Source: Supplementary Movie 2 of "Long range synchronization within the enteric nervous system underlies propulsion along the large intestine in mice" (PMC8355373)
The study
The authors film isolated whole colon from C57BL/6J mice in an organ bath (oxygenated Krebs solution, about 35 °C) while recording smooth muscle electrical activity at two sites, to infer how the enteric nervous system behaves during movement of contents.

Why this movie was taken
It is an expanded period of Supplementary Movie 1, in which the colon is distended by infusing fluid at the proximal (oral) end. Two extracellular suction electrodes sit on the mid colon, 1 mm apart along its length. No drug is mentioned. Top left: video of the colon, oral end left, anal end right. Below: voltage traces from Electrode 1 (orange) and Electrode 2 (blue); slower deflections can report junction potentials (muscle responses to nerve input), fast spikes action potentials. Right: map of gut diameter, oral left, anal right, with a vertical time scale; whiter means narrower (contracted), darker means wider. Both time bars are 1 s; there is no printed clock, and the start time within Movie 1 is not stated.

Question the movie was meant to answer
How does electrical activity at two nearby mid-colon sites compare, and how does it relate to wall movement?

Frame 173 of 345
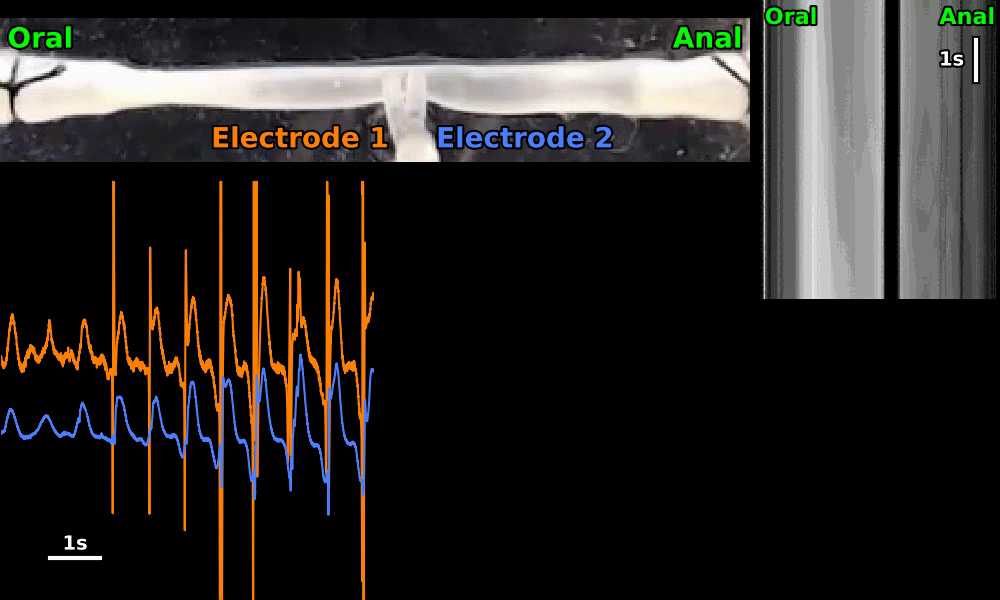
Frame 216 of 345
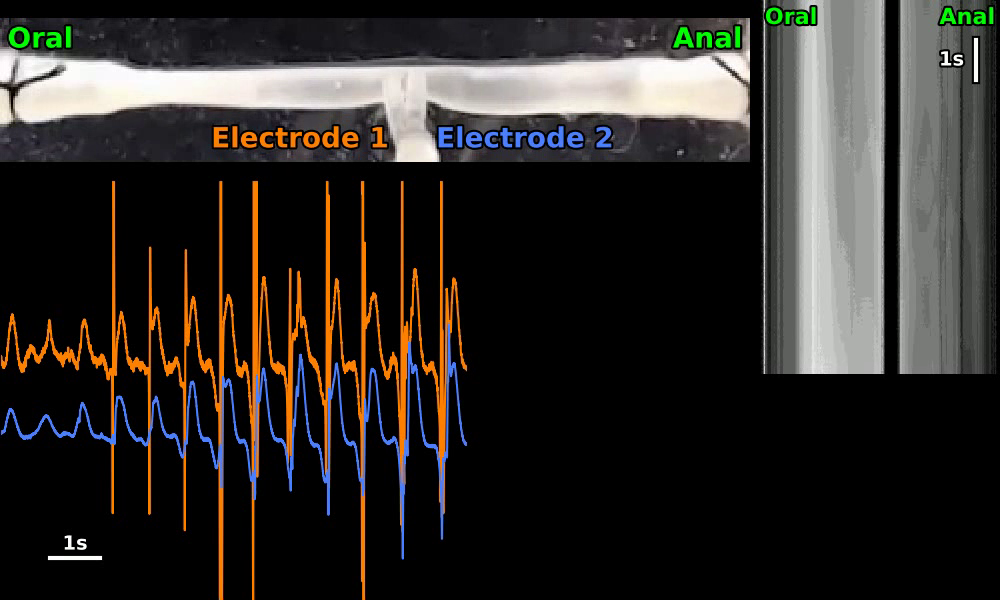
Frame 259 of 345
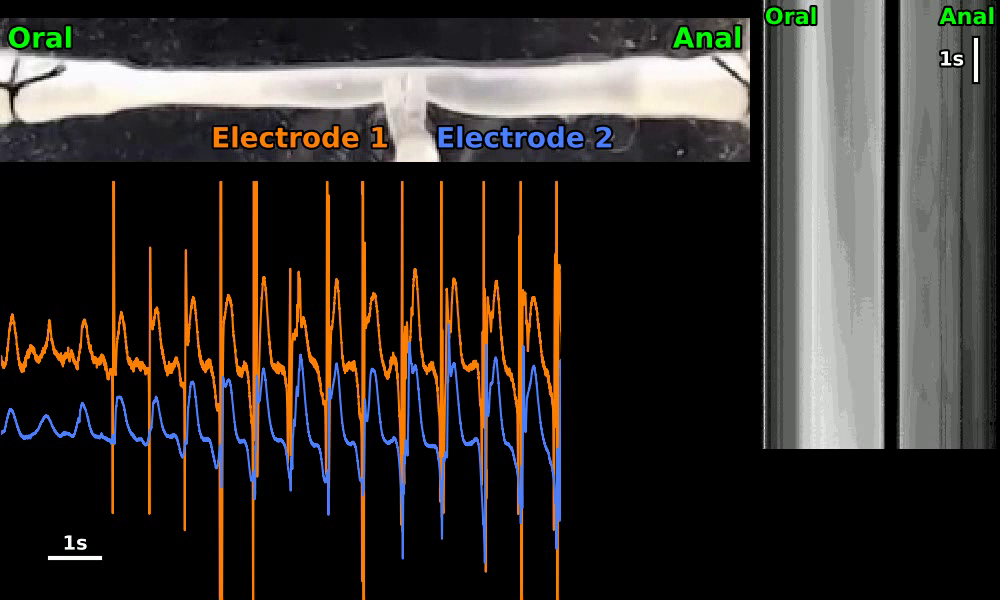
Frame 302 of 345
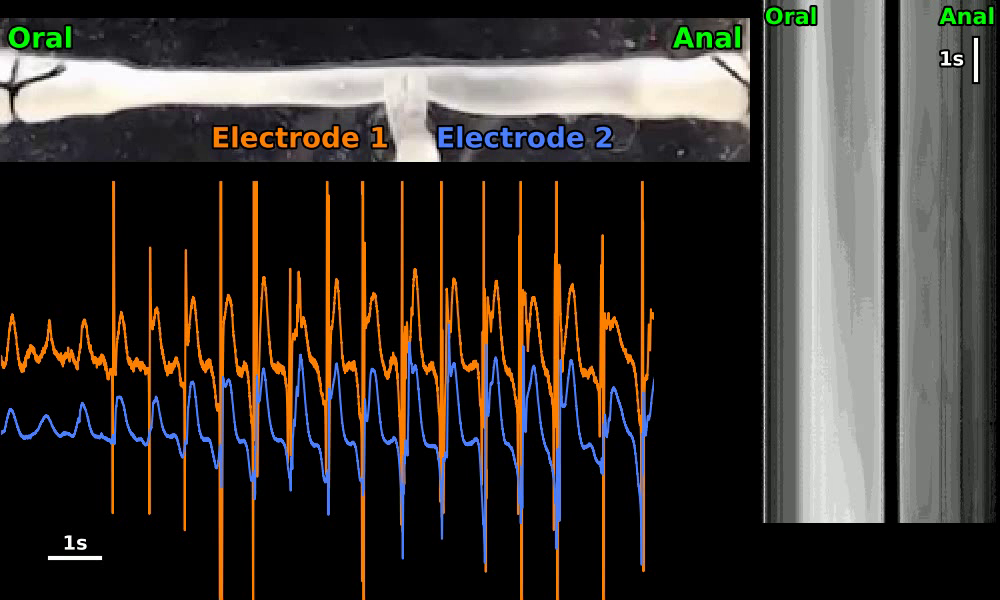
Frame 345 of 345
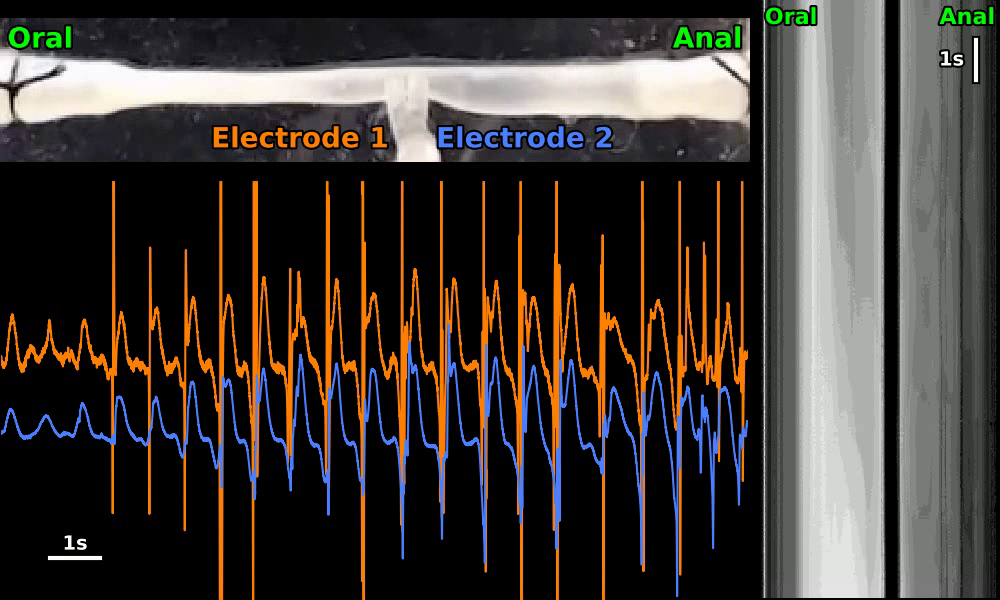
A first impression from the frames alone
Late 'bunching' may be extra beats inserted into a preserved rhythm. Seen: after the spike near frame 315, the next spike events at Electrode 1 come about 0.46, 0.26 and 0.44 s apart. The first two intervals add to about 0.72 s, the usual cycle, so the second event falls where the next regular beat was due. Both proposed extra events follow a regular beat by nearly the same delay, about 0.45 s. Inference: this resembles interpolated extra beats with fixed coupling. The muscle or a local circuit may re-fire without resetting the clock, which would place the clock upstream, probably in the myenteric network. This is an alternative to the notes' reading that the even rhythm is lost. Only two extra events are seen, so chance is possible.

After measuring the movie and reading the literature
Late colon spikes bunch, but preserved clock unproven
In one recording from an isolated mouse colon, two early electrical spikes appear as the wall narrows nearby, but the next regular spike, checkable for only one of the two, did not come when an undisturbed clock would predict.

The decisive tests come first. The proposal needs a forward phase test, many extra beats and raw junction-potential phase. Only the first could be run, on one extra beat, and it came out against the proposal: 0 of 1 predicted spikes.

What is seen. During filling the mid colon shows junction potentials about every 0.72 s, most with an action potential. At the end of Movie 2 the last main spikes at Electrode 1 are 0.478, 0.267 and 0.456 s apart; the first two sum to 0.745 s against 0.723 +/- 0.061 s (15 intervals), and Electrode 2 has paired events. The early spikes number two, in one recording. A smaller spike the reader left out falls 0.15 s after the first beat.

The reader expected the next regular beat 0.25-0.3 s after the last spike. In Movie 1, aligned to 0.1 pixel, Electrode 1 is silent until about 0.84 s after it, 1.8 cycles after the beat said to be on time. The regular train also drifts by up to 0.15 s. A preserved clock is not excluded: a slow hump at Electrode 2 falls near the missed time, and later beats lie loosely on the old grid (1.80, 3.22, 4.22, 5.11 cycles). A reset is comparably compatible. Random intervals reproduce the sum within one SD 15% of the time; adding equal coupling, 1.3%, for a pattern picked afterwards.

The more ordinary reading is irregular extra firing as the contraction arrives. The wall narrows then, and close spikes occur at three of three mid or distal sites, in Movies 1/2, 3 and 5. In Movie 3 they scatter from 0.22 to 0.43 s. The link is timing only, and evidence goes against it: the proximal site of Movie 3 shows no comparable bunch, small events 0.31-0.46 s apart occur in Movie 7 without propagation, Movie 1 has an irregular early burst, and intervals lengthen while the wall keeps narrowing. I therefore give it about 60%. Nerve or muscle origin is untested.

The paper plots the bunch in Fig. 1b,c; Fig. 1f appears to stop before it. I did not open Fig. 2, which pools the 1 mm data, or Figs. 3-10. Passages read do not discuss extra beats. The nearest opened paper is the source itself; searches found no direct precedent. What is left as new is one bunch's intervals and a failed prediction.

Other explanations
A. Interpolated extra beats on a preserved upstream clock (about 12%).
For: sum 0.745 s against 0.723 s, equal couplings (n = 2), an E2 hump near the expected time, E2's next dip close to the second predicted beat, a loose later grid.
Against: 0 of 1 predicted E1 spikes, only 1 of 2 extra beats has an on-time successor, and the train drifts.

B. The last extra beat resets the rhythm (about 15%).
For: the next E1 event comes 0.84 s later, near one cycle (predicted x 473.8 +/- 0.6, seen about 475).
Against: the first extra beat did not reset it (next spike 0.267 s later), E2's next dip fits less well, and a later interval is about 1.0 s.

C. Movement or suction-electrode artefact (about 8%, or contributing to wave shape).
For: timing matches wall narrowing; AC recordings can distort slow shapes.
Against: sharp large spikes at both sites, no clear jump in frame-to-frame motion near the electrodes in the last bins. No direct artefact test was possible.

D. Display or scaling artefact (<1%): the same events appear in Movie 1 and Fig. 1b,c.

About 5% is left for causes not listed.

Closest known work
Nearest opened paper: PMC8355373 (source). Same: plots this bunch in Fig. 1b,c and describes distal spikes rising as the contraction arrives. Left as new: only the measured intervals of one bunch and the forward check, which failed for the clock idea.

PMC7418536 (opened at passages): mouse colon viscerofugal neurons and muscle burst at about 2 Hz in motor complexes (interburst 518 ms), persisting in nicardipine. Same: supports a neural source for the regular rhythm. Differs: passages read do not treat extra beats or resetting.

PMC9837477 (opened at passages): guinea pig colon, suction electrodes and diameter maps. Similar method; nothing on interpolated beats in the passages read.

PMC3997013 (search result only, not opened): neuromechanical loop in rabbit colon.

Six searches found no paper on interpolated or phase-preserving extra beats in neurogenic colonic activity; they cover titles and abstracts only.

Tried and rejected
- Forward test in Movie 1: the predicted E1 spike is absent, 0 of 1.
- Stiff clock in the regular train: it drifts; detrended lag-1 correlation (-0.19, 15 intervals) is uninformative.
- Fixed coupling elsewhere: Movie 3 E2 spikes 0.22-0.43 s apart; Movie 5 E2 mostly 0.33-0.51 s without a clear parent rhythm.
- Movie 7 as a non-propagating comparison: large main spikes 0.50-0.60 s apart, but late small events 0.31-0.46 s apart, so it is not a clean negative control.
- E2 humps to separate preserved clock from reset: Movie 1 resolution too coarse.
- Not run: pooled test over many distensions, phase of raw EJPs, drug tests of nerve against muscle.
- Display scaling, repeated frames and single-channel glitch: not supported.

